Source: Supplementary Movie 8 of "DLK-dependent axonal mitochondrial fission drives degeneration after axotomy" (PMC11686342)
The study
The authors cut axons of cultured human iPSC-derived glutamatergic neurons (i3Neurons, WTC11 line) with a laser, film the response, and test what the kinase DLK and the mitochondrial fission protein DRP1 do in it.

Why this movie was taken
It follows neuron cell bodies after axotomy. Green is most likely GFP targeted to mitochondria, so it reports their shape and position, not the whole cell outline. No drug or knockout is named for this movie. Single panel; more than one labelled cell is in view, and no label says which was axotomised or where the cut was made. There are 14 frames; the printed clock runs from 00:00 to 00:13 "hrs", and it is unclear whether this means 13 minutes or 13 hours. Scale bar 25 µm.

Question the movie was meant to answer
Does the mitochondrial signal in neuron cell bodies change over time after axotomy, and do cells in the same field differ?

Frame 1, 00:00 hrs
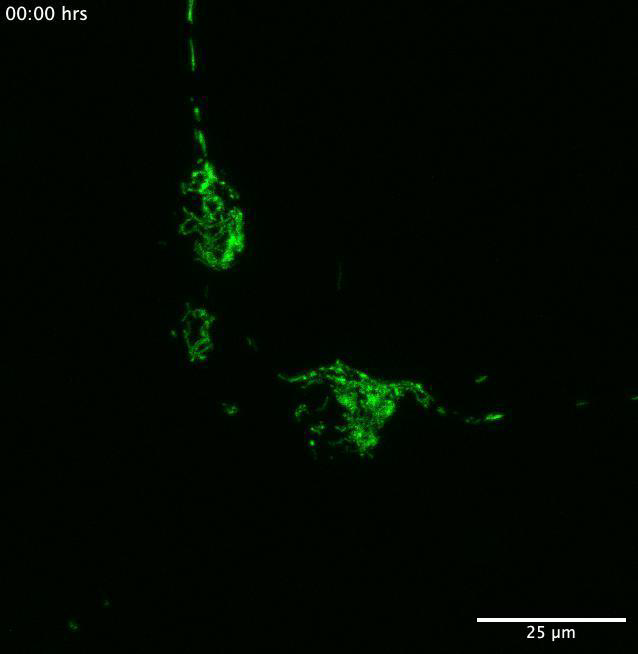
These human neurons maintain their mitochondria as a dynamic network in the cell body and send individual ones out along their neurites. The separate threads and rods are mito-GFP in the matrix; the companion film of this same field (Supplementary Movie 9) shows whole filled somata, as cytoplasmic mApple should, so the two listings are swapped. Known from other work, DRP1 constricts and divides mitochondria while mitofusins and OPA1 fuse them, so their length reflects that balance; DLK carries retrograde signals from damaged axons back to the nucleus (PMC11968826). The movie asks whether injury reaches the somatic mitochondria and shifts the balance, perhaps toward fission.

At the start, the network is still largely tubular. The upper soma, about 12 by 18 µm, holds looping, branched threads, and its neurite carries slender mitochondria in single file, as expected in a narrow process. A smaller cluster of tubules lies nearby; in the companion film it sits in a flat, veil-like expansion that a short stalk joins to this soma, so it is probably a second process and not another cell body. The lower, polygonal soma packs its mitochondria into a dense mass on one side, with threads running into two processes, the thicker of which is probably its axon. That crowding may be overlapping tubules rather than fragmentation. Which neuron was cut, and how long ago, cannot be told, so these differences are a baseline and not yet an injury response.

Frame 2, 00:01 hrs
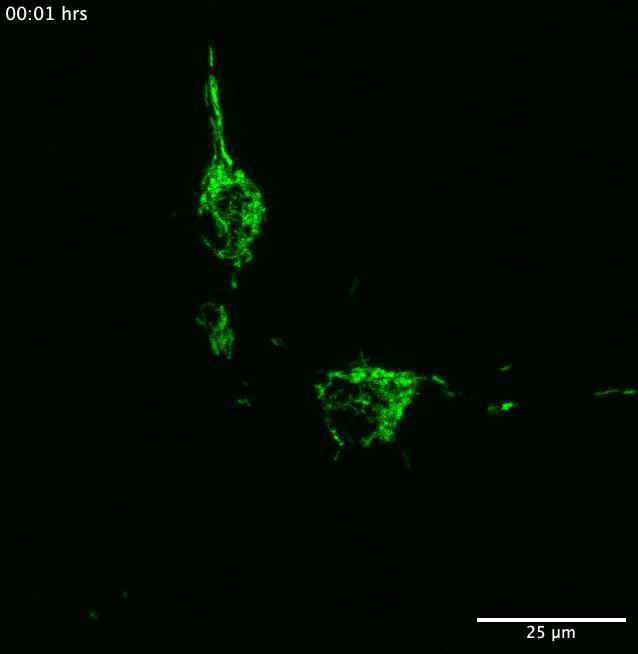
The neurons rearrange their mitochondria without clearly breaking them up. In the upper cell, long threads now lie side by side in the neurite base, where short, spaced mitochondria sat in single file before, while the neurite farther out looks emptier. Motors on microtubules may have drawn mitochondria toward the soma or fed them out from it, and fusion could add length; a change of focal plane could also contribute. Its somatic network remains tubular, with a denser rim.

In the lower cell, mitochondria now outline a dark space, probably the nucleus, with the densest mass still on the same side. The thread in the process toward the smaller cluster is no longer visible, so its mitochondria have withdrawn or left focus. In the thickest process two rods, about 4 and 2 µm long, now lie end to end farther out. The smaller cluster's ring has become parallel tubules with a fine loop, so its mitochondria slide freely within the flat expansion.

The whole field shifted together by about 3 µm, so that displacement is not migration. Such extensive remodelling probably favours an hour between frames over a minute, but does not prove it.

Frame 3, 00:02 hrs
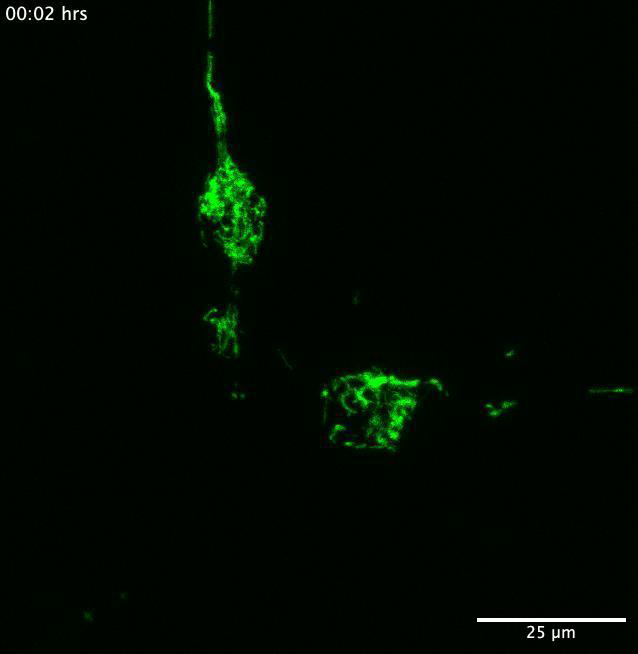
The neurons keep redistributing mitochondria, and the two large somata begin to look different. In the upper cell, mitochondria again occupy the neurite farther out, as a thin, kinked file leaving the field, while signal at the neurite base has thinned. The emptier distal neurite I noted earlier was therefore temporary, which fits ongoing motor-driven traffic, or a neurite moving through focus, better than lasting withdrawal. Its somatic tubules now cross the formerly open centre, but remain thread-like.

In the lower cell, the dense mass has opened into thicker, curved tubules and short, blob-like pieces, with separate rods along the edge opposite the dense rim. This could be early fission, but curved tubules persist and a different optical section through the same network would also separate overlapping threads, so it needs to last to count. Mitochondria now intrude on the dark space, probably passing over or under the nucleus.

The smaller cluster stays tubular, its loop now a hook.

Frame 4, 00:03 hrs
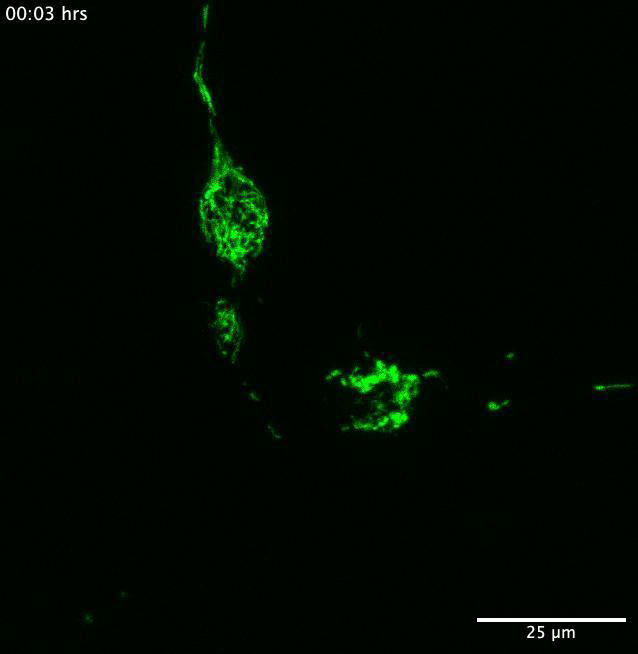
The two large neurons now differ more clearly in how they organise their mitochondria. The upper cell keeps a tubular network: fine threads form a mesh through its soma, follow its edge and converge into the neurite base, which has refilled. Slender mitochondria still occupy the neurite farther out, so fusion and transport are probably keeping pace with division there.

In the lower cell, the curved tubules have given way to thick clumps in a C around a dark space, probably the nucleus, and the rods along its open side are gone. Because the upper cell is sharply resolved, a field-wide loss of focus is unlikely, though this soma may sit at a different height. Shortening by DRP1, swelling, or dynein-driven clustering could each produce this; the clumps are too bright to show whether the pieces are separate, so fission remains a guess.

The smaller cluster has lost its hook and shows blobs beside a remaining thread, with two short mitochondria beyond it, perhaps in a thin process. This weakens my description of it as staying tubular.

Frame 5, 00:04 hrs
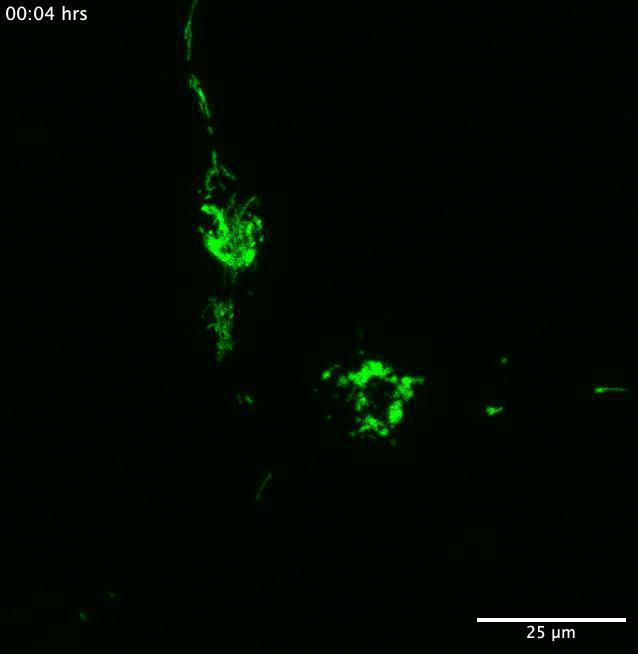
The upper neuron now gathers its mitochondria at the soma pole opposite the neurite, which narrows the contrast with the lower cell. Its even mesh has become a thick, bright crescent with fine threads fanning toward the neurite and short pieces along one side. The neurite base holds only a few looping threads, while slender mitochondria remain farther out. Since threads survive, clustering explains this better than wholesale fission; dynein-driven transport, or a nucleus shifting toward the neurite and displacing them, could each produce it, and a new focal plane could contribute. The companion mApple film shows this soma filled to its full outline, so the cell itself has not shrunk to that pole. My idea that fusion and transport were holding this network steady now looks too confident.

In the lower cell, the clumped state persists and the C has broken into distinct masses with gaps around the dark space. That makes a passing change of focus less likely, but each mass may still contain many mitochondria, so fission is unproven. Its thickest process, probably the axon, is joining in: the rod farther out keeps its place but shortens from about 7 to 5.6 µm and thickens at the end nearer the soma, while the mitochondrion closer to the soma shortens from about 4 to 3 µm. The change therefore already involves soma and process together.

The smaller cluster again shows fine threads, so its blobs were temporary.

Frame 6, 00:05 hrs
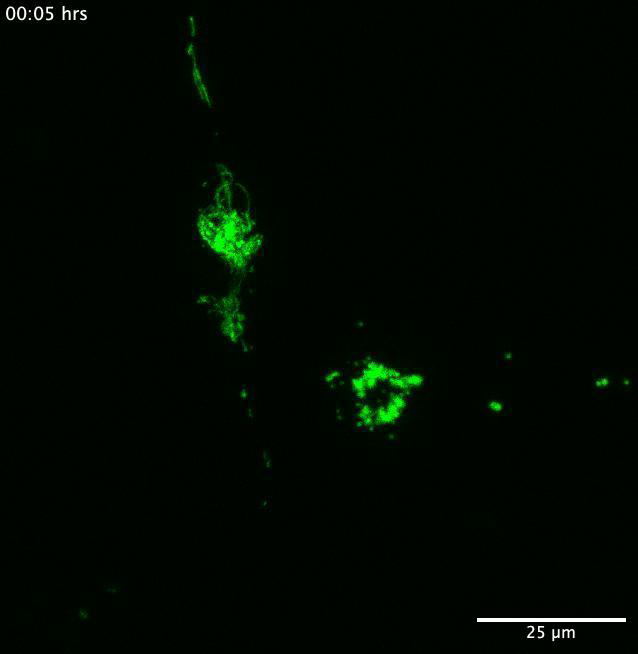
The lower neuron's mitochondria now round up in its process as well as its soma, the best evidence for division so far. The rod farther out, about 5.6 µm long until now, is replaced by a touching pair of dots and a separate dot about 4 µm away, near its other end. Pieces spaced along the rod's former line are what DRP1 constriction would leave, although swelling, or one mitochondrion leaving as others arrive, could look similar. The mitochondrion nearer the soma instead shortens to under 3 µm and rounds without visible daughters, so rounding alone also occurs. The companion mApple film shows one continuous thick process, probably the axon, running from this soma through both sites, roughly 14 and 32 µm out, so they belong to the same cell. The soma keeps its lumpy ring around the dark space, with small dots at its edge, and its mApple outline is still intact: the mitochondria are changing in a cell that has not yet come apart.

The upper neuron loosens its crescent into a central tangle, with long threads arching into the neurite base and slender mitochondria farther out. Its clustering at one pole has eased, and the contrast between cells returns. Faint mitochondrial signal joins its soma to the smaller cluster, as expected if that cluster lies in its second process.

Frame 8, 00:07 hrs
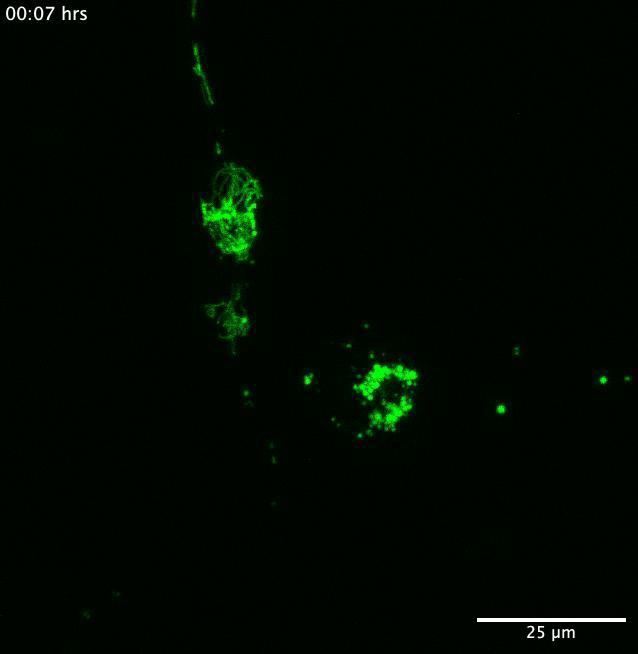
The lower neuron breaks down in this interval, which changes what its round mitochondria mean. In the companion cytoplasmic mApple film its processes break up at 00:06, and by 00:07 the soma has ballooned into a sphere about 16–20 µm across and lost about a third of its mApple in one step, while the upper neuron keeps nearly all of its own. Its mito-GFP signal does not drop, so cytosol is escaping through a failing plasma membrane while the mitochondria are left behind, as in lytic cell death.

The clumps have resolved into spheres about 1 µm across around the dark space, packed to one side of the balloon, with no long threads left. Rounding had begun before the rupture, so it is not simply its consequence. DRP1 division could separate the pieces, but dividing a thin tubule should not by itself widen it, so swelling, perhaps from calcium overload or lost membrane potential, probably contributes, although bright signal exaggerates width. In the process, the touching pair has become one round dot while the separate dot stays about 4 µm away, so at least that separation lasts. A small group now lies about 4 µm farther from the packed beads, at the balloon's edge, so the ballooning probably carried it there rather than motor transport.

The upper neuron briefly packed its mesh, then spread long, looping threads toward the neurite base above a dense band. Its tubules and its cytoplasm persist beside the dying cell.

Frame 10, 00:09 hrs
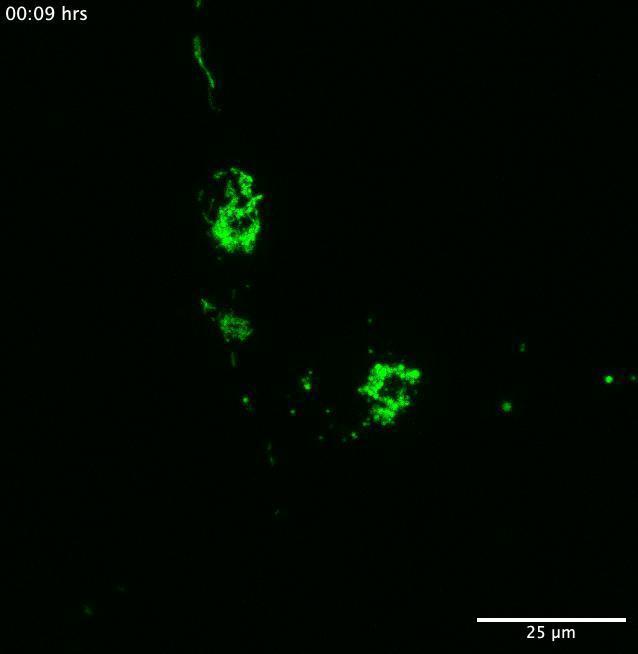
The lower neuron is now a dying or dead remnant, while the upper neuron's network coarsens inside an intact cell. In the companion mApple film the lower neuron's balloon fades to a ghost, with only about a third of its 00:06 signal left by 00:09, mostly on the bead mass. That explains why no threads return: without cytosol and an intact membrane, neither fusion nor motor transport is likely to continue. Its beads pack slightly closer around the dark space as the cell empties, and the small dots scattered on the side toward the smaller cluster lie within or along the edge of the fading balloon, so they are probably mitochondria stranded as it emptied rather than traffic along thin processes. The mitochondria in its former process also stay round and in place.

The upper neuron's mitochondria first gathered at the soma pole opposite the neurite, leaving a few long threads arching toward the neurite base; those threads then gave way to thick, knobbly segments and short rods. This could be early fission or swelling, but this cell has clustered and reopened before, and bundled tubules would look similar. Its neurite still holds a slender mitochondrion about 10 µm long, so any change is confined to the soma. Whether it is starting down the lower cell's path cannot be told yet.

The smaller cluster has lost its loops and become a compact mesh of fine, short threads, without beading.

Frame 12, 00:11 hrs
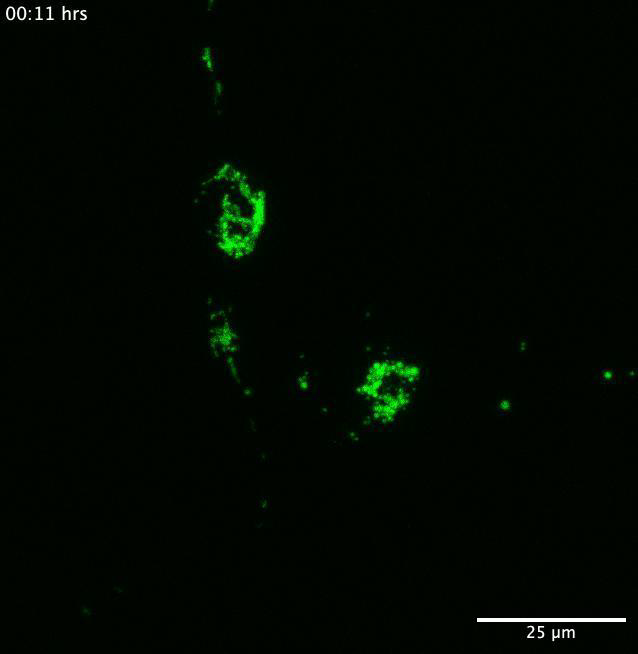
The upper neuron may now be shortening its mitochondria, but as a living cell, unlike its neighbour: in the companion mApple film its soma stays filled and its neurite continuous. Its knobbly segments first gave way to a few separate dots near the neurite base; the soma now holds lumpy bands around dark spaces, packed along one edge, with few long threads left. Division, swelling or tight bundling of tubules could each give that texture. In its neurite, a slender mitochondrion about 10 µm long persisted at first, then was replaced by two shorter pieces along the same line. DRP1 constriction would leave that pattern, although overlapping mitochondria sliding apart could too. My statement that change was confined to the soma no longer holds. A delayed version of the lower cell's response is possible, but nothing here resembles its ring of round beads.

The lower neuron keeps its beads in almost the same arrangement, and most of its cytoplasmic mApple is gone. This stillness reports a cell without working transport, rather than a regulated pause in mitochondrial movement; fewer small dots lie outside it.

The smaller cluster's mesh has loosened into short pieces, with a tail leading into a thin process that the companion film shows ending in a small foot, so this part of the upper cell remains structured.

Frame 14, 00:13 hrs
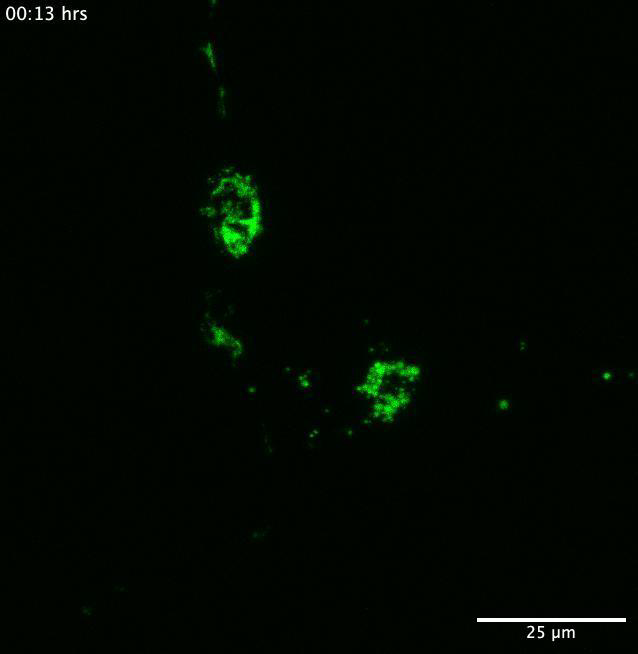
The upper neuron's mitochondria have still not fragmented the way its neighbour's did. They form thick bands along one edge and a dense wedge at the pole opposite the neurite; renewed clustering, partial refusion or a shift in focus could each produce this, so division in the soma stays unproven. In its neurite, the two mitochondria remain separate, each about 4–5 µm long, which fits lasting division but does not rule out two that slid apart. In the companion mApple film this soma and its neurite remain continuous, though dimmer, which bleaching could explain.

The lower neuron keeps almost the same ring of beads, the most durable change in the movie, but it is now a remnant: less than a fifth of the mApple it held at 00:06 remains. A pair of small dots about 6 µm beyond the beads, toward the smaller cluster, lies close to where the balloon's edge had been, so loose mitochondria from the burst cell explain it as well as transport does.

The smaller cluster lost its tail and condensed into a curved band.

Somatic mitochondria therefore do change, and differently between cells: one neuron's mitochondria clumped and rounded before it ruptured, while its neighbour survived with a remodelled network. Without knowing which axon was cut, neither injury nor DLK–DRP1 signalling can be assigned as the cause.

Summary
Two neighbouring neurons diverge: the lower one's mitochondria clump and round up and the cell then bursts, while the upper one remodels its network and survives. At 00:00 the upper neuron held looping tubules, with slender mitochondria in its neurite; the lower neuron held a dense mass with threads running into two processes. Both rearranged these networks over 00:01–00:02. The lower neuron's mitochondria then thickened into clumps around a dark space, possibly the nucleus (00:03–00:04), while those in its thickest process, probably the axon, shortened and became dots by 00:05. By 00:07 the soma held beads about 1 µm across. The companion mApple film of this field (Supplementary Movie 9) shows its processes breaking up at 00:06, its soma ballooning at 00:07 and its cytosol draining away by 00:09–00:13. The beads then barely moved. Division probably separated some pieces, and swelling probably rounded them. The upper neuron clustered its network at one pole (00:04), reopened it (00:05), coarsened it (00:09) and ended with thick bands (00:13); its neurite mitochondria stayed elongated, though shorter. The smaller cluster, probably in a second process of the upper neuron, remodelled without beading.

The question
The movie answers it partly. Somatic mitochondria clearly change, and cells differ: the lower neuron goes from curved tubules (00:02) through clumps (00:05) to persistent beads (00:09, 00:13), while the upper neuron never forms a lasting beaded ring. The late beads and their stillness belong to a ruptured cell; only the changes up to 00:05–00:06 describe mitochondria in an intact soma. Whether the upper cell is spared, uncut, delayed or mildly affected stays open. The movie cannot link the change to axotomy: no cut, cut cell or pre-injury frame is identified. The lower neuron is the likelier injured cell, but that is a guess from its fate. The clock probably counts hours, since a fine process from the smaller cluster lengthens by several micrometres per frame in the companion film. There is no DLK or DRP1 manipulation, so neither protein's role is tested.

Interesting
First, mitochondrial change precedes cell rupture. Clumping starts at 00:03 and rounding is clear by 00:05, but the lower soma keeps its outline until 00:06. This could mean calcium entry or energy failure that reaches mitochondria before the membrane gives way, or a death programme driven from the cut axon; light damage is also possible. I am confident of the order, not of the cause. TMRM, a calcium reporter, a membrane-impermeant dye and imaged but uncut controls would separate these.

Second, soma and process changed together. The mitochondria about 14 and 32 µm out lie in the lower neuron's own process and shortened over 00:02–00:05, as the soma clumped. In the study's axon films (Supplementary Movies 6 and 7), beading sweeps along most of a cut axon within three or four frames while its cytoplasm is still largely continuous, and the cytoplasm breaks up later. A similar wave reaching this soma would fit, but frames here are too sparse to show its direction; confidence is moderate. In rat and chick axons, injury-induced shortening needs Drp1 and mitochondrial calcium uptake, and can recover (PMC8209475); here it did not. Faster imaging from the cut to the soma, with and without DLK, would test whether the wave decides the cell's fate.

Third, the upper neuron repeatedly concentrated mitochondria at the pole opposite its neurite (00:04, 00:09, 00:13). This may reflect dynein-driven gathering or a nucleus shifting toward the neurite; confidence is moderate for the pattern, low for the mechanism. Volumetric imaging with nuclear and microtubule markers, plus dynein inhibition, would test it.

